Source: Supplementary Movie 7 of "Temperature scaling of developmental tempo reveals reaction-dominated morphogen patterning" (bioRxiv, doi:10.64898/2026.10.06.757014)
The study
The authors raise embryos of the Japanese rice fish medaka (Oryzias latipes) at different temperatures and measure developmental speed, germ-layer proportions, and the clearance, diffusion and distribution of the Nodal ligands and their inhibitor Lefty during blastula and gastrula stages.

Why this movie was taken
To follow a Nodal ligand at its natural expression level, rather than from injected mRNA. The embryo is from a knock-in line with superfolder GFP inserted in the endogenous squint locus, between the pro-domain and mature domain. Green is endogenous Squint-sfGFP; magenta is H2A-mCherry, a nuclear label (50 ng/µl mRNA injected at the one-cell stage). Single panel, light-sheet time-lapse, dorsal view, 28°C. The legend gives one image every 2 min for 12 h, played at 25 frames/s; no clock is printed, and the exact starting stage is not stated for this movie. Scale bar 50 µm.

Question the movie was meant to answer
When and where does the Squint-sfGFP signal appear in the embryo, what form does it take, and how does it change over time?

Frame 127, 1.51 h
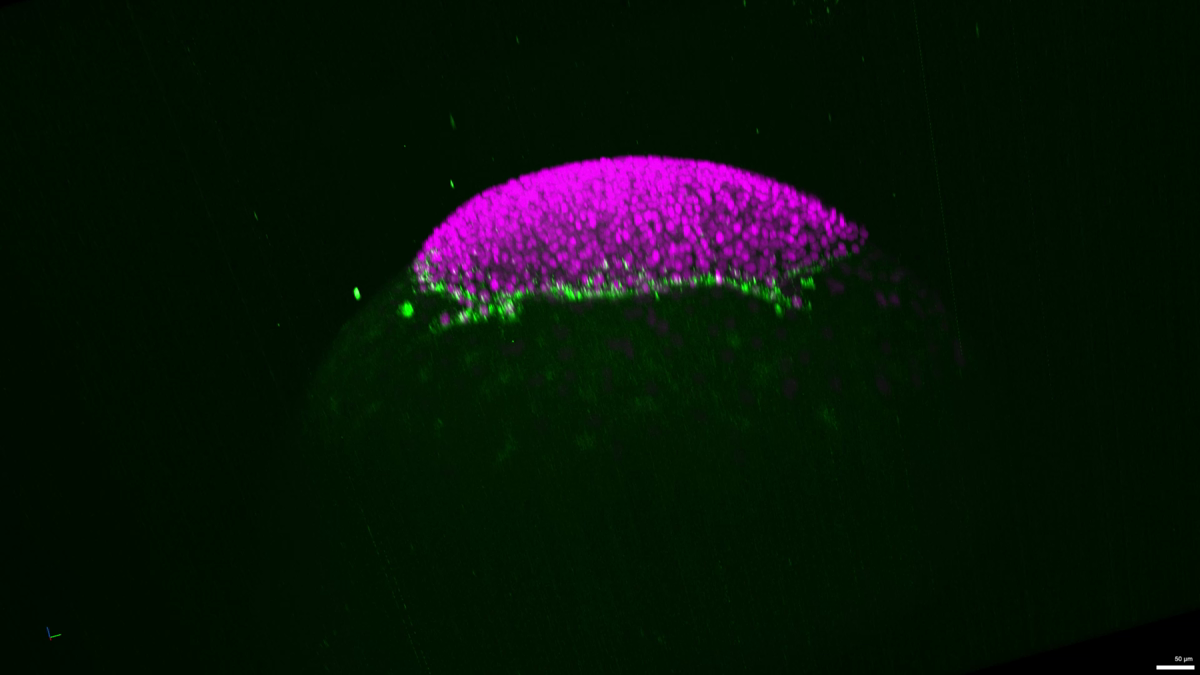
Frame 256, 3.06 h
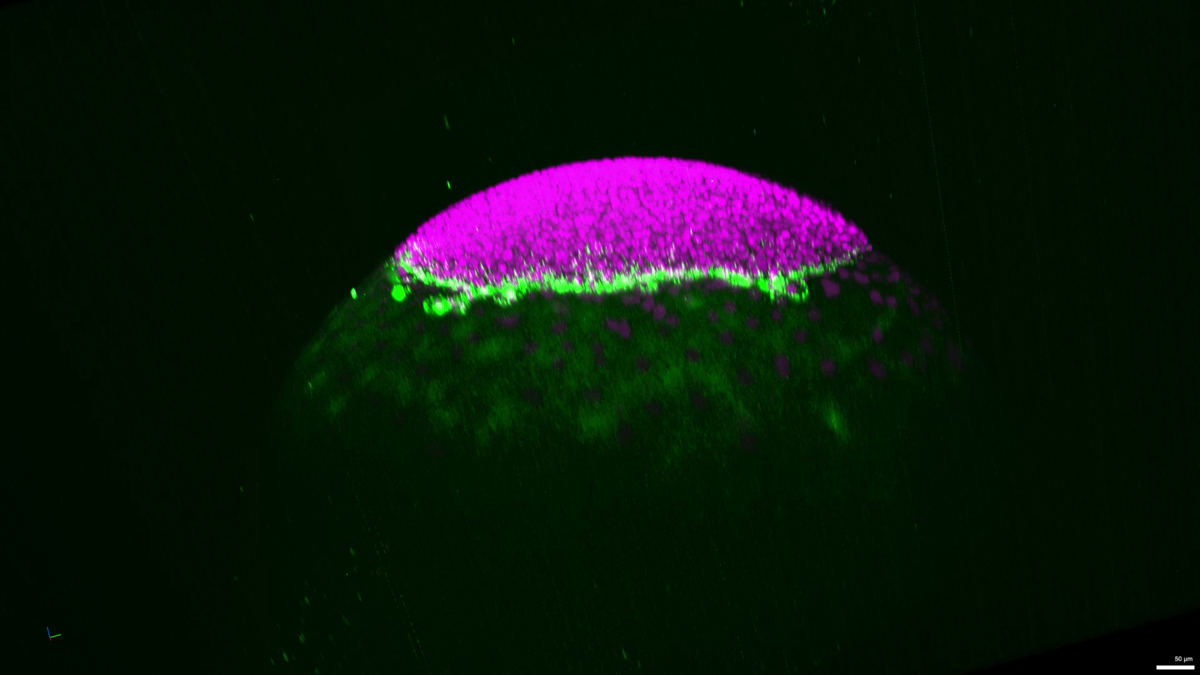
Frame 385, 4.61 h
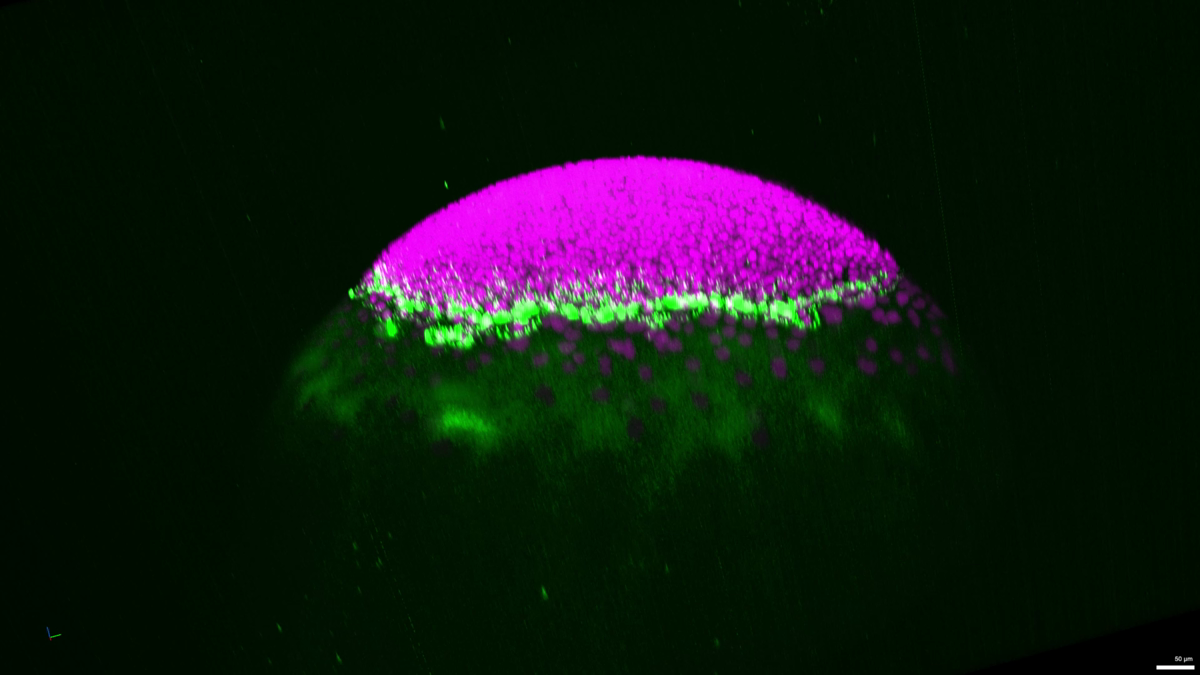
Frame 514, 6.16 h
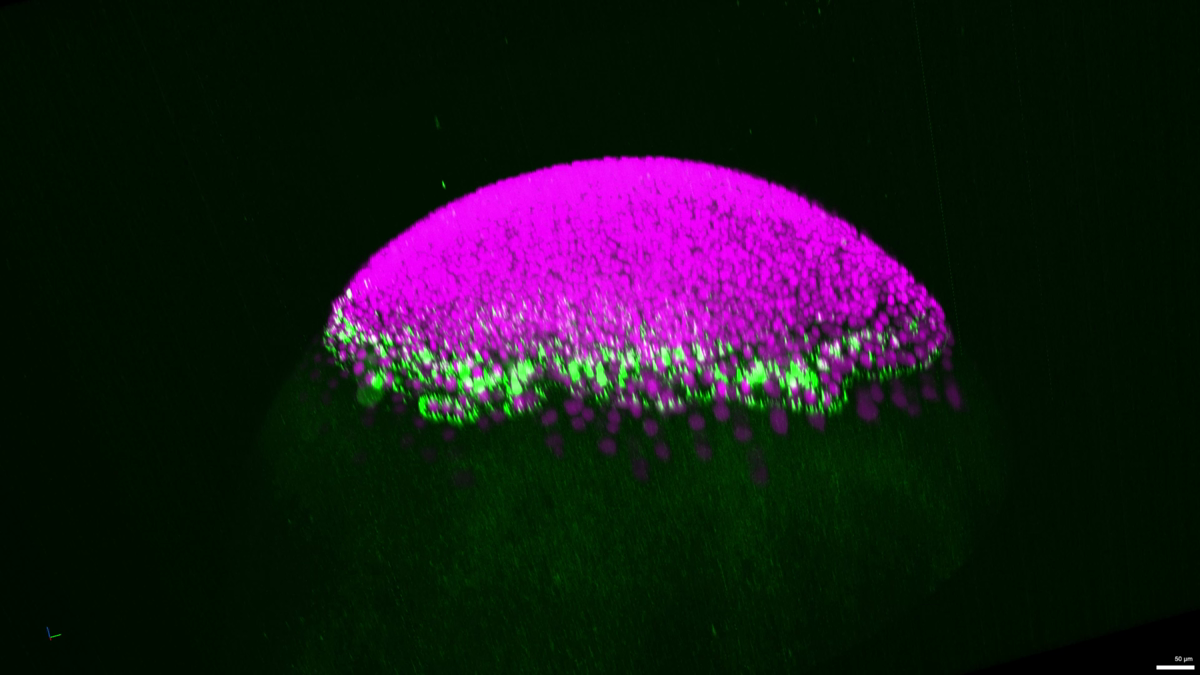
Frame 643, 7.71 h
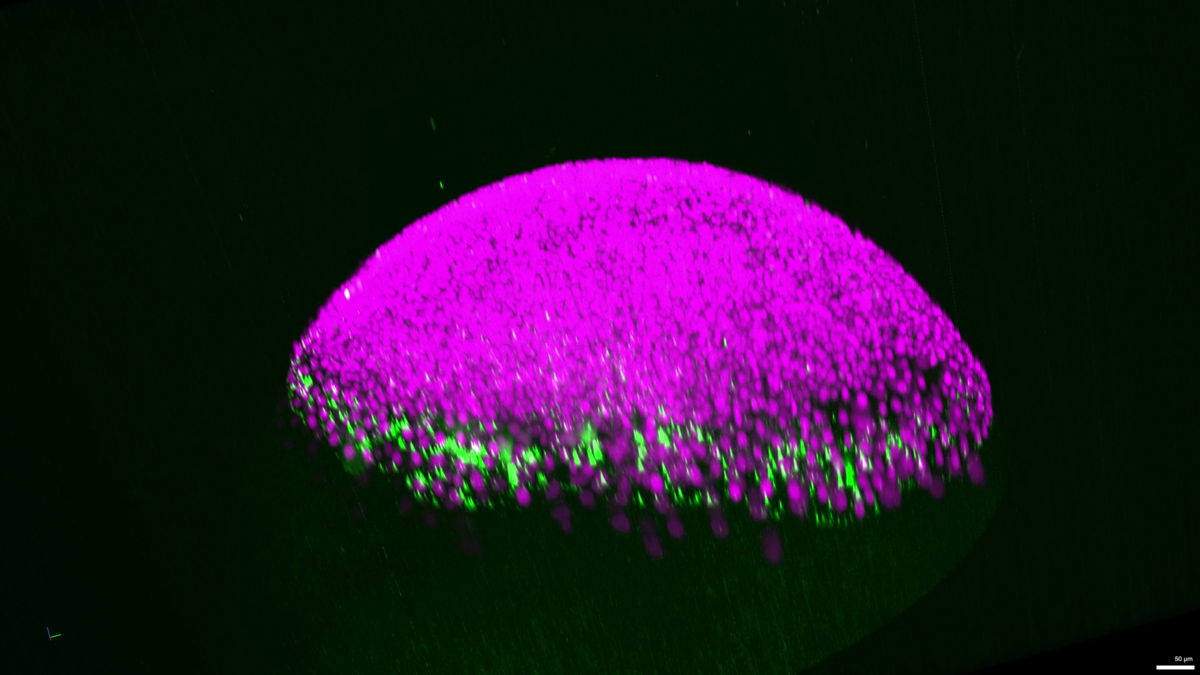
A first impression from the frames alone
Transient sfGFP-channel haze fills the syncytial belt, then is released over the yolk. Seen: a diffuse patchy signal appears around the yolk syncytial nuclei at about 1.4 h, after the marginal Squint row. It strengthens to about 4 h, leaves nuclei dark and stops near the outermost nuclei. From about 5 h it loses that border, streams vegetally, and by 6.2-6.9 h is an even glow over the yolk. Known: zebrafish yolk syncytium expresses the orthologous Nodal transcript, and secreted proteins should be punctate or reticular inside cells. Inference: this may be a second, syncytial Squint pool, perhaps in ER or retained as precursor, and distinct from the granular marginal pool. A developmentally timed yolk autofluorescence or scattered marginal light would look similar.

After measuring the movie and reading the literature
Tagged Squint fills yolk syncytium, then spreads vegetally
In a medaka embryo carrying a fluorescent tag on its own Nodal signal Squint, a second, cloudy pool appears in the yolk's nuclear belt just outside the dorsal blastoderm; in this one embryo, as the blastoderm starts to spread, the cloud loses its sharp edge and a fainter glow extends over the nucleus-free yolk.

The decisive controls are absent: no untagged embryo, no syncytial marker, no photoconversion. What follows is seen unless marked as inference.

Before a teleost embryo gastrulates, the yolk beside the blastoderm holds a belt of nuclei in shared cytoplasm, the yolk syncytial layer. In zebrafish this layer transcribes Nodal genes and helps induce mesendoderm. The movie follows the medaka Nodal ligand Squint, tagged in its own gene.

The first reader's observation holds. After the granular row lights up at the blastoderm margin, a patchy haze rises among the sparse nuclei outside it. Belt intensity climbs from 5 to 26 grey levels above the offset by about 4.1 nominal hours, while background outside the embryo stays fixed. The haze is no simple tail of the bright margin: it has a second maximum further out, and its border lies near the outermost nuclei. From about 4.6 h the border gives way. Streams fan from the brightest patches; the detectable edge travels about 220 µm in 1.15 nominal hours while the blastoderm advances about 60 µm, and far-yolk excess rises sevenfold. This follows the first movement of the margin.

The best reading (inference) is a syncytial Squint pool. Squint transcript lies in a dorsal band reaching over this belt, the haze is dorsal only in the animal-pole view, and a second embryo, at 18°C, builds similar patches (2 of 2) while its far yolk stays flat. Against this, those 18°C patches carry a faint red trace, so autofluorescence is unlikely but not excluded.

Mechanism is untested. Nuclei look dark, but 89% did so before the haze, and darkness depends on magenta brightness. The belt falls as the yolk brightens, but total signal also falls while the blastoderm covers the belt, so transport is not proved; synthesis further out or spread outside the yolk membrane remain possible. The spread is one embryo: the 28°C panel of Movie 9 seems to be the same one, and the 18°C recording stops too early. The 12-h clock may be nearer 10 h.

The paper partly reports this. It says diffuse signal follows the puncta, but assigns it to the periderm; Fig. 4d shows haze and streams without describing them. Supplementary Fig. 6 was not opened.

So the syncytial source is a medaka protein-level case of a known zebrafish arrangement. The vegetal dispersal was not found in print. If photoconverted syncytial Squint stays in the belt while unconverted signal appears over the yolk, the release reading fails.

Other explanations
(1) True enveloping-layer (periderm) signal, the authors' word: about 10%. FOR: the text. AGAINST: the haze lies outside the dense blastoderm among sparse nuclei that the blastoderm later covers, and spreads onto nucleus-free yolk. 'Periderm' may be loosely used or mean periblast (inference, untested).
(2) Timed yolk autofluorescence: about 8%. FOR: no untagged sibling; faint red over the 18°C patches. AGAINST: dorsal restriction, match to mRNA, fixed background.
(3) Scattered light from the bright margin: about 2%. AGAINST: non-monotonic profile; patches disperse while the margin band persists.
(4) For the late glow only: new synthesis further out, extracellular spread in perivitelline fluid, or a view effect of the moving embryo: together about 40%. Streams joined to patches favour transport but do not prove it.
(5) Free sfGFP cleaved from Squint: open for both claims. Dark nuclei argue only weakly against it, as the display confounds them.

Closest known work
Nearest: PMC2873407 (opened, passages): zebrafish ndr1 and ndr2 are expressed in the YSL and account for part of its inducing activity. Same: source tissue. Differs: zebrafish, transcript, no protein movement. Left as new: endogenous Squint protein in the medaka YSL (already pictured by the source paper as 'periderm'), and the vegetal dispersal (one embryo).
PMC5745085 (opened, passages): zebrafish YSL expresses cyc and sqt; YSL vg1 mRNA rescues; Vg1 without Nodal stays in the ER whereas Cyc and Sqt are extracellular. Differs: injected mRNA, no endogenous Squint pool; its extracellular Sqt speaks against simple ER retention of Squint.
PMC9178097 (opened, passages): cites YSL ndr1 cooperating with maternal ndr1. Differs: transcripts.
PMC7416079 (opened, passages): treats release of Nodal from YSL as established. Differs: explants; release towards the embryo, not over the yolk.
PMC10565248 (abstract only): endogenous Fgf8a knock-in gradient in zebrafish; a different ligand.
PMC9569377 and PMC4887204 (abstracts only): Nodal and Lefty mobility in blastoderm, not YSL.
No medaka report or yolkward spread was found in seven searches.

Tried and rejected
Gain drift: background is constant. Margin scatter: the profile has a second maximum. Nuclear exclusion as proof of a secretory compartment: withdrawn, because the deficit depends on magenta and exists before the haze. Closing the protein budget: failed, total falls after 5.2 h. Movie 9 at 28°C as an independent repeat: withdrawn because debris, bright patch and order of events resemble the main movie; a streak-matching test of identity was inconclusive. Fixed-box series for that panel was swamped by blastoderm. Movie 8 shows nuclei near the margin only; Movie 4 is low-magnification tbxta:Venus, too dark to test YSL autofluorescence.

